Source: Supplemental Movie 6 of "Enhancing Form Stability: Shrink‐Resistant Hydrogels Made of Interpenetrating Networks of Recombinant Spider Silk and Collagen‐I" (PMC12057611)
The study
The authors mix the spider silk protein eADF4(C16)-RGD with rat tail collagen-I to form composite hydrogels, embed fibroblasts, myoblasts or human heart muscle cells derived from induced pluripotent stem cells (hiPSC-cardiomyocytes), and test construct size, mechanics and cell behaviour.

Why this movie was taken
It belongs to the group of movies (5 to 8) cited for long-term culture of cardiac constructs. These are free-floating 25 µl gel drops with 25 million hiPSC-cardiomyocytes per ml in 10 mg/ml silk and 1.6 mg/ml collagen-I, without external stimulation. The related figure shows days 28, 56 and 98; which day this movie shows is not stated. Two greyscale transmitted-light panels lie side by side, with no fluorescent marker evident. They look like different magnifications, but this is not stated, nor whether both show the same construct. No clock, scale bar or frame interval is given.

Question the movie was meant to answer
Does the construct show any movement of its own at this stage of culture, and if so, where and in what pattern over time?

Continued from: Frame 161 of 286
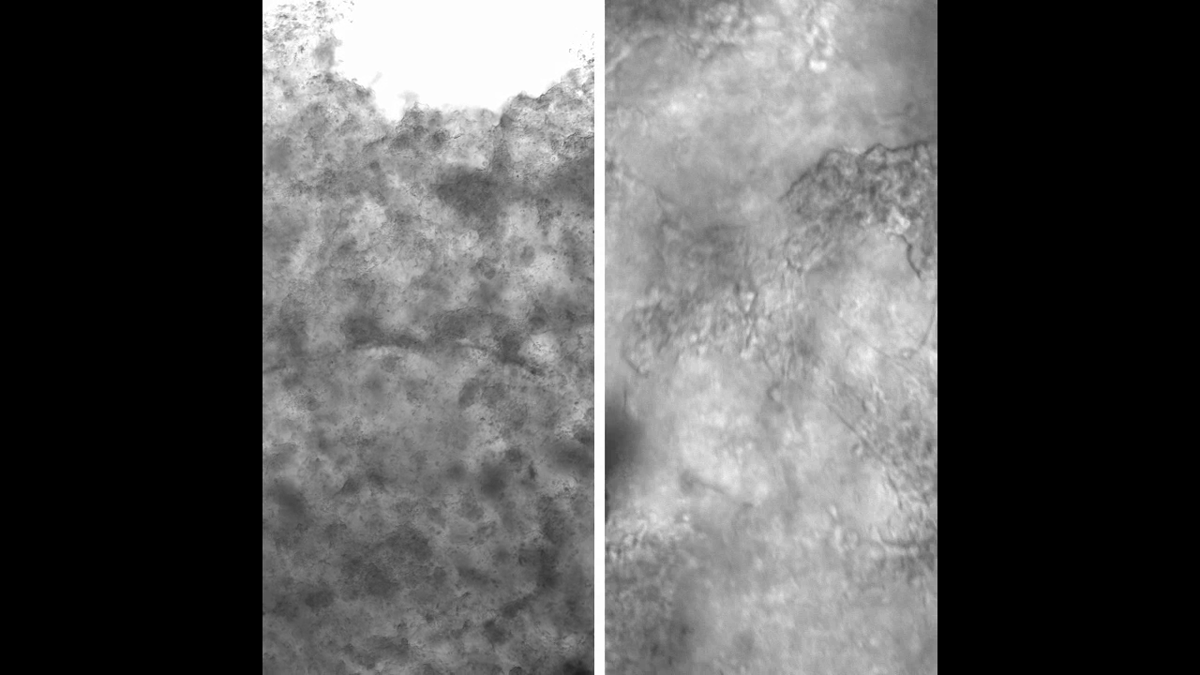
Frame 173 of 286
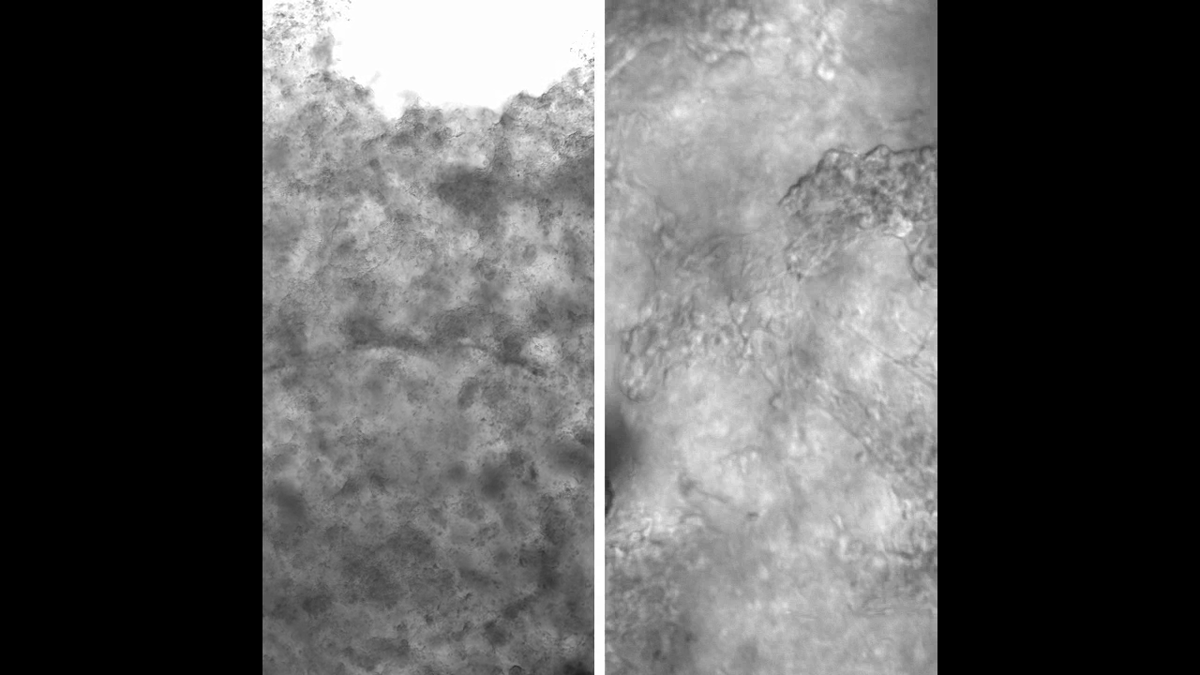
The cardiomyocytes of the closer view reach the peak of their fourth contraction, hold it briefly and relax. The left granular clump edges up to its limit near the upper clump and the ring-like body reaches its highest point, both around frames 165 to 167. Small bodies in the clump are distinct during this hold. Recoil starts by 169, is fastest around 171, and by 173 has covered most of the way. Peaks near frames 15, 65, 115 and 165 give three equal intervals, so pacemaking is steady. The delayed, rapid return also recurs, as expected if calcium removal and cross-bridge detachment follow a similar course each time.

The recoil is again graded: the clump's lower edge travels roughly twice as far as the ring-like body, while the upper clump shifts less. Bright bodies above move back the opposite way sideways. The same parts of the silk-collagen network are therefore probably loaded in each beat.

Tissue at the margin holds its third contraction until about frame 166, with the edge and deeper tissue drawn toward each other, and then begins a slower return.

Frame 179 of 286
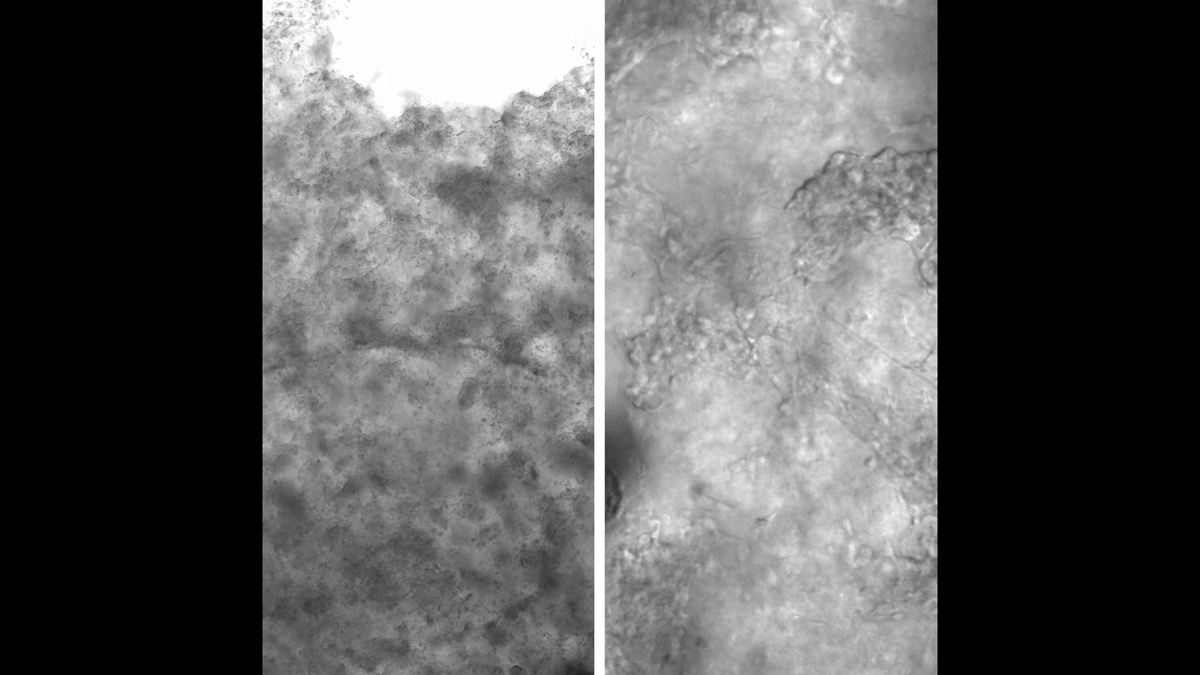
The cardiomyocytes of the closer view have passed the rapid part of their fourth relaxation, and the tissue repeats the shared movement seen after the third beat. Slanted streaking of the left granular clump fades by about frame 175 as its lower edge slows on its downward return. From then on the clump, the ring-like body, the upper clump and tissue lower down mainly move together, sideways and slightly downward, and by frame 179 they lie a little past their earlier resting place. Strands and small bodies sharpen, consistent with slower motion.

This comes about 50 frames after its counterpart, so it belongs to each beat and is unlikely to be casual drift of the floating construct. Relaxation therefore has two phases: fast local release as cross-bridges detach, then a regional swing beyond rest. Cells elsewhere contracting or relaxing later could produce the second, as could a rebound of the whole drop. Tissue at the margin is in the slow last part of its own third relaxation.

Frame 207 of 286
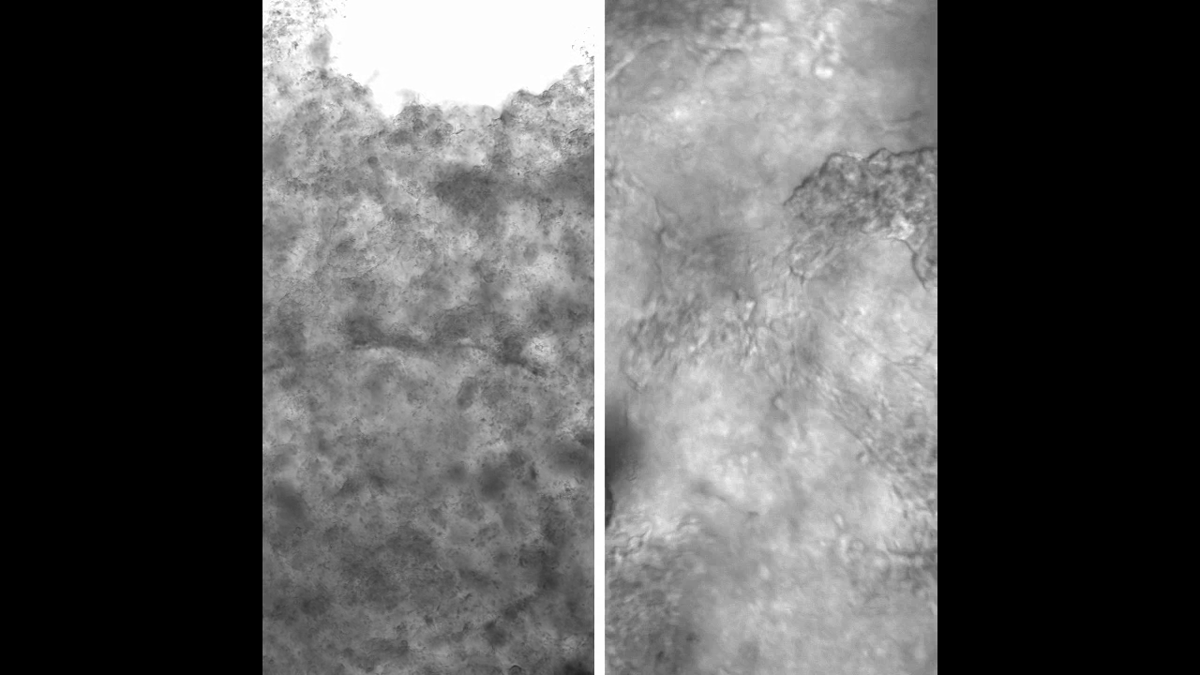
The cardiomyocytes of the closer view end their fourth relaxation, approach rest, and then begin a fifth contraction. After its swing past rest at about frames 179 to 181, the region reverses and creeps back as one piece by shrinking steps, most of it by frame 193 and the remainder almost up to the next beat. The tissue is then back in its resting shape. By 207 the left granular clump is streaked and its lower edge drawn up toward the upper clump, while the bright bodies above shift sideways.

This onset, near frame 203, comes about 50 frames after the fourth. The cells probably reach threshold on a steady schedule, with no sign so far of skipped or extra beats. The upper clump keeps distinct granules while the left clump streaks and strands below fade, so the blur mostly reflects uneven tissue motion, in and through the focal plane, rather than a general loss of focus.

Tissue at the margin completes its third relaxation by about frame 190 and then rests. It does not fire with the closer view this time, as expected if its interval is longer.

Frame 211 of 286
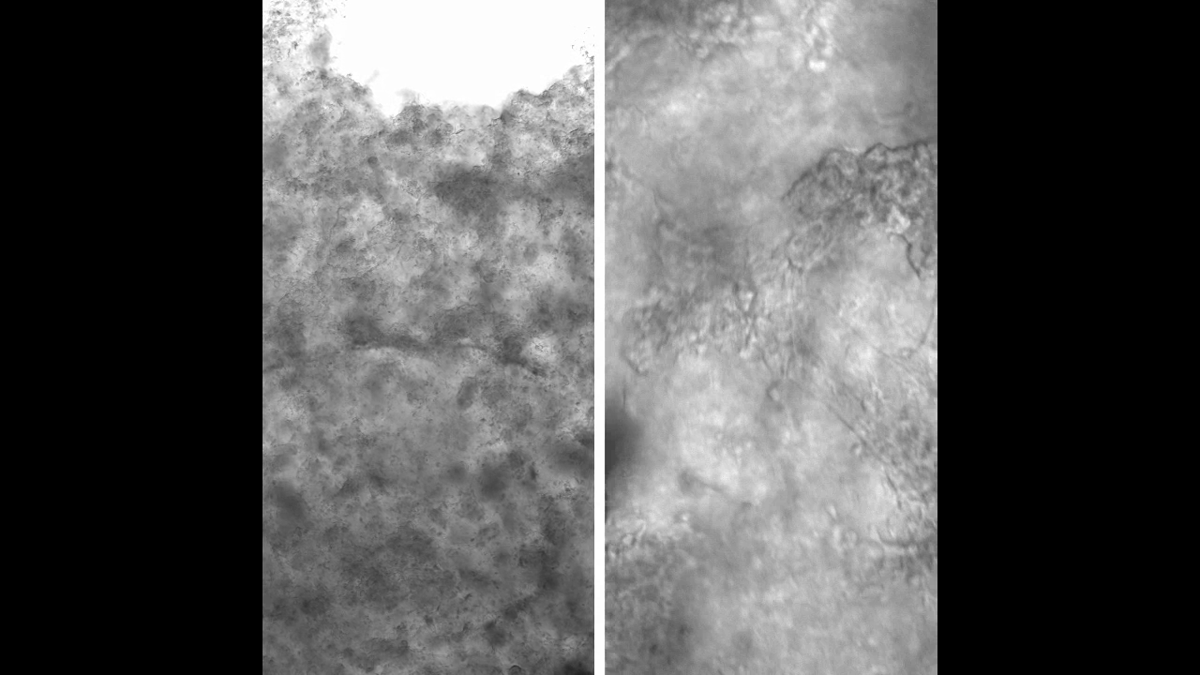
The cardiomyocytes of the closer view carry their fifth contraction through its fast part, matching the stage the fourth beat had reached 50 frames earlier. Not only the timing but also the course of shortening therefore repeats from beat to beat, as expected if similar calcium release recruits a similar set of cross-bridges. The left granular clump is still streaked at frame 209. By 211 its small bodies are separating again, with its lower edge drawn farther up.

The ring-like body and the small dark body farther down move upward together by nearly equal steps from 207 to 211, with no measurable delay between them. The silk-collagen network thus probably transmits the pull quickly across this region, or its cells are activated nearly together. The upper clump and the bright bodies above also shift upward and sideways in the same sense, so regional displacement again accompanies local shortening. The peak is not yet established. Tissue at the margin remains at rest.

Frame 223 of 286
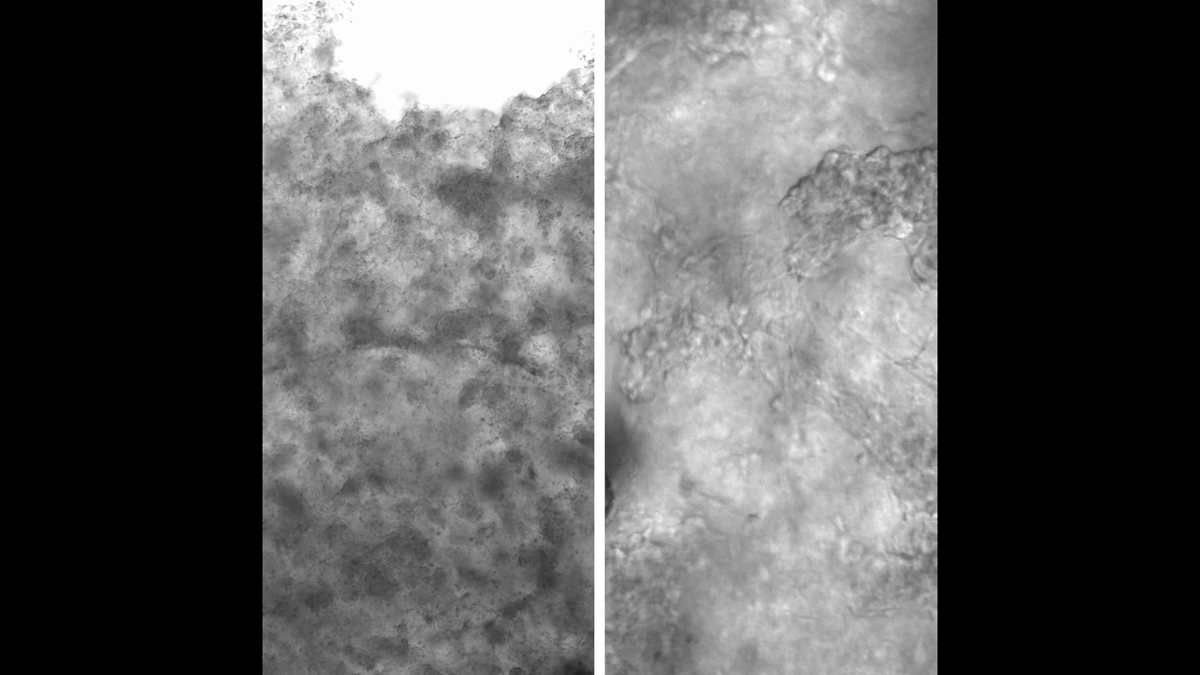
The cardiomyocytes of the closer view hold their fifth contraction and then relax, again on schedule. The left granular clump is sharpest near its limit around frames 213 to 215. It starts back about frame 217, is streaked by fast recoil through 219 to 221, and has its lower edge and separate bodies again by 223. The peak near 215 makes a fourth interval of about 50 frames, as expected if one stable pacemaking source drives each beat.

The ring-like body and the small dark body farther down reach their highest points together around frame 215, and begin falling together by 217, somewhat less than half as far as the clump's edge. The silk-collagen network probably transmits the release as quickly as the pull.

Tissue at the margin contracts a fourth time, starting about frame 214. Its edge is drawn fully inward by 221 to 223, and deeper tissue begins to move up to meet it about 4 frames later than the edge moved. The margin shortens while the closer view relaxes, so the two clearly do not share a rhythm in this movie.

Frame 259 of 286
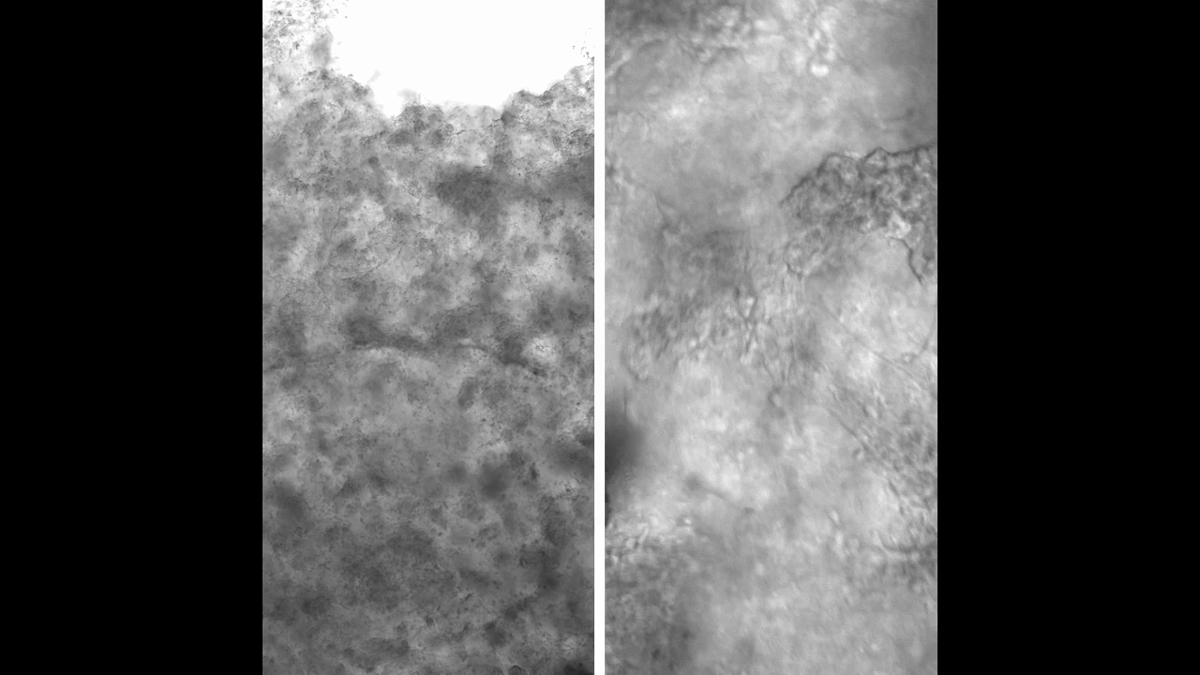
The cardiomyocytes of the closer view finish their fifth relaxation and contract a sixth time, so pacemaking shows no sign of failing. The left granular clump regains its rounded lower edge by frame 229, as the whole region swings slightly past its resting place and then creeps back by shrinking steps. By about frame 251 its granules and the ring-like body are near their resting places. Detail softens slightly at 253. By 259 the clump is streaked and drawn up toward the upper clump, with the ring-like body also raised.

This onset, near frame 253, again follows the last by about 50 frames. The clump streaks while strands to its right and the upper clump's outline stay distinct, so strain is still uneven across the silk-collagen network.

Tissue at the margin completes its fourth beat. The edge and deeper tissue are closest at about frame 227, roughly 64 frames after the previous peak, and then separate again, most of the way by 243 and fully by about 255. The margin therefore moves with a rhythm of its own, slower in this movie than that of the closer view.

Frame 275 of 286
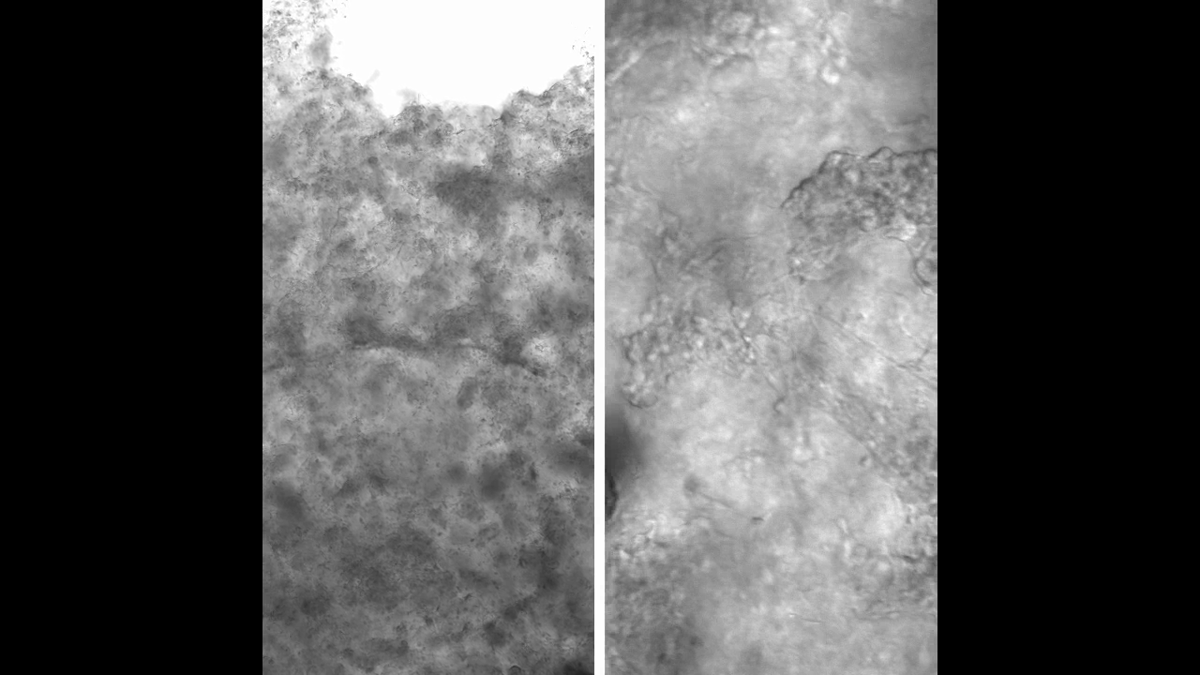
The cardiomyocytes complete a sixth contraction, hold it briefly and relax, extending the regular rhythm to a fifth peak-to-peak interval of about 50 frames. In the closer view, the left granular clump sharpens near its limit around frame 264, softens as recoil begins about 267, and is streaked at 270 and 272. By 275 its rounded lower edge and separate bodies are back. The timing again resembles earlier beats, so calcium release and removal probably follow a stable course, and the clump travels as far as before, with no sign of fatigue.

The ring-like body falls about half as far as the clump's edge. Between 272 and 275 it, the small dark body lower down and the bright bodies above all shift the same way sideways. Regional movement through the silk-collagen network thus begins before local recoil is clearly over, so the two phases overlap.

Tissue at the margin rests throughout this beat, between two of its own contractions or nearly so, which again shows that the two views are not in step.

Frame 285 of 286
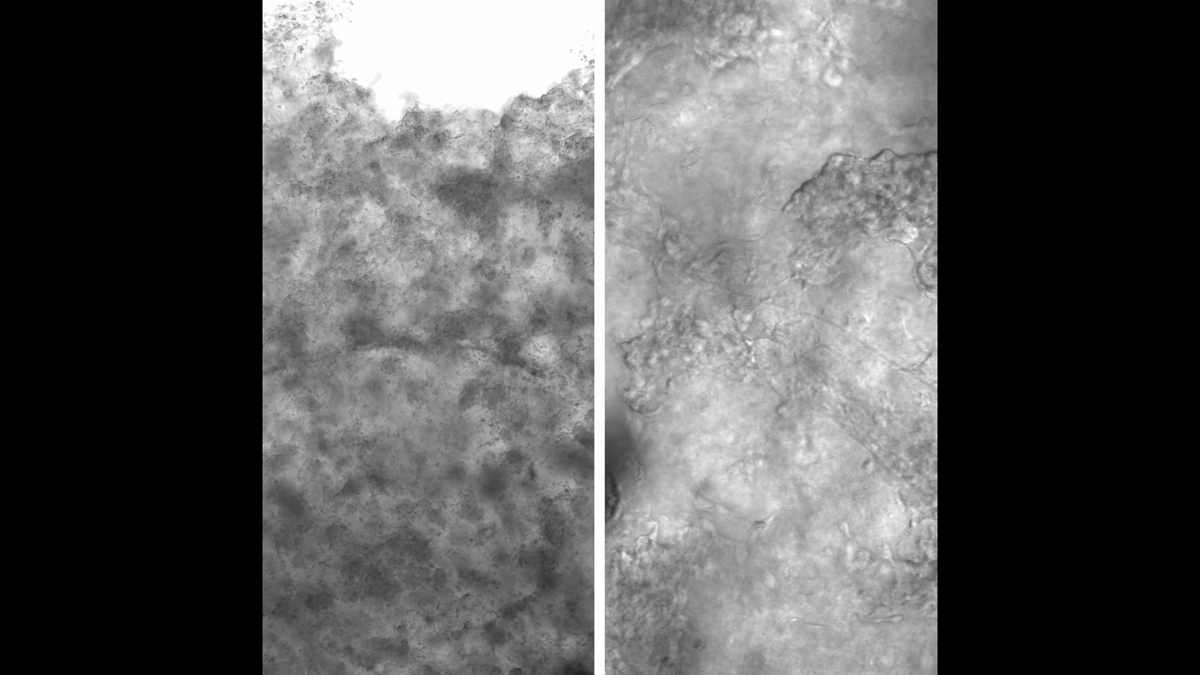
The cardiomyocytes of the closer view complete their sixth relaxation, with little active tension probably left. The left granular clump, the ring-like body and the small dark body below move sideways and slightly downward together, again to a point a little past their resting place by about frame 281. From there they start to creep back as small bodies and strands sharpen. This is the same regional swing that followed earlier beats, so the movie ends before full rest. The brief jump back at frames 279 and 280 shows tissue exactly as at frame 223, so it is probably a misplaced image rather than an extra twitch.

Six regular beats without pacing argue for stable intrinsic pacemaking in this region.

Tissue at the margin begins a fifth contraction at about frame 279, some 64 frames after its fourth. By 285 its edge is drawn fully inward and deeper tissue has started to follow, so the movie ends with the margin contracted while the closer view relaxes. Repeated at an even interval and with the same inward movement each time, this is a beat, not a focus change.

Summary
The hiPSC-cardiomyocytes contract rhythmically without external stimulation, presumably driven by spontaneous pacemaking, calcium release and actomyosin shortening. In the closer view they complete six contractions, peaking near frames 15, 65, 115, 165, 215 and 265, so 50 frames apart. Each contraction draws the left granular clump toward the upper clump, pauses briefly, then releases quickly. The whole region then swings sideways slightly past its resting place and creeps back almost until the next beat. Strain is uneven: the clump's lower edge travels about twice as far as the ring-like body below it. The silk-collagen network probably carries force between cells and returns elastic energy, with viscous drag slowing the creep. The cells generating the force cannot be identified.

Tissue at the construct margin, in the other view, also beats. It completes four contractions, with the margin and deeper tissue closest near frames 37, 101, 163 and 227, and has begun a fifth when the movie ends. The edge moves inward first, deeper tissue moves up to meet it, and the distance between them shortens by about 1.5%.

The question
The movie answers this clearly: tissue in both views moves by itself in a steady rhythm. In the closer view, rest at frame 1 contrasts with near-peak shortening at 165 and 215, and with recoil at 75 and 275. Movement is greatest at the left granular clump, smaller around it, and partly shared by the whole region. At the margin, frames 1, 75 and 211 show rest, while 35, 101, 161, 223 and 285 show the edge drawn inward; these beats start about 63 frames apart. The closer view is a crop of the recording in Supplemental Movie 7, whose clock makes its interval about 1.67 s, or 36 beats per minute. The margin has no such clock; if it was filmed at the same rate, it beats about 28 times per minute. Force, culture day and synchrony across one construct remain unanswered, because the panels are probably separate recordings.

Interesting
1. The two views beat at different intervals, 63 frames against 50. I am sure of the difference on screen, but not that it exists within one construct, because recordings and frame rates may differ. Separate pacemakers with weak electrical coupling are possible: on coatings of this silk, distant clusters of neonatal rat heart cells beat out of step while adjoining ones beat together [PMC7260369]. Calcium imaging of both regions in one construct, with connexin-43 staining, would test it.

2. At the margin the edge moves about 4 frames before the deeper tissue in each complete beat. Activation spreading inward could explain this, as could slow mechanical transmission through the gel. Voltage or calcium imaging with displacement mapping would separate them.

3. Relaxation in the closer view has a fast local phase, then a shared swing beyond rest that creeps back. I am fairly sure of the pattern, not the cause: later contraction elsewhere, a rebound of the floating drop and matrix viscosity are all possible. Wide-field displacement mapping with the drop held, or across silk-collagen ratios, would help.

4. Contraction is highly reproducible: the clump's travel varies by only a few percent between beats. Looped playback does not explain this, because successive beats are not identical and the resting position drifts slowly downward, by about a tenth of the clump's travel over five beats. Longer recordings with embedded beads would distinguish drift from remodelling.

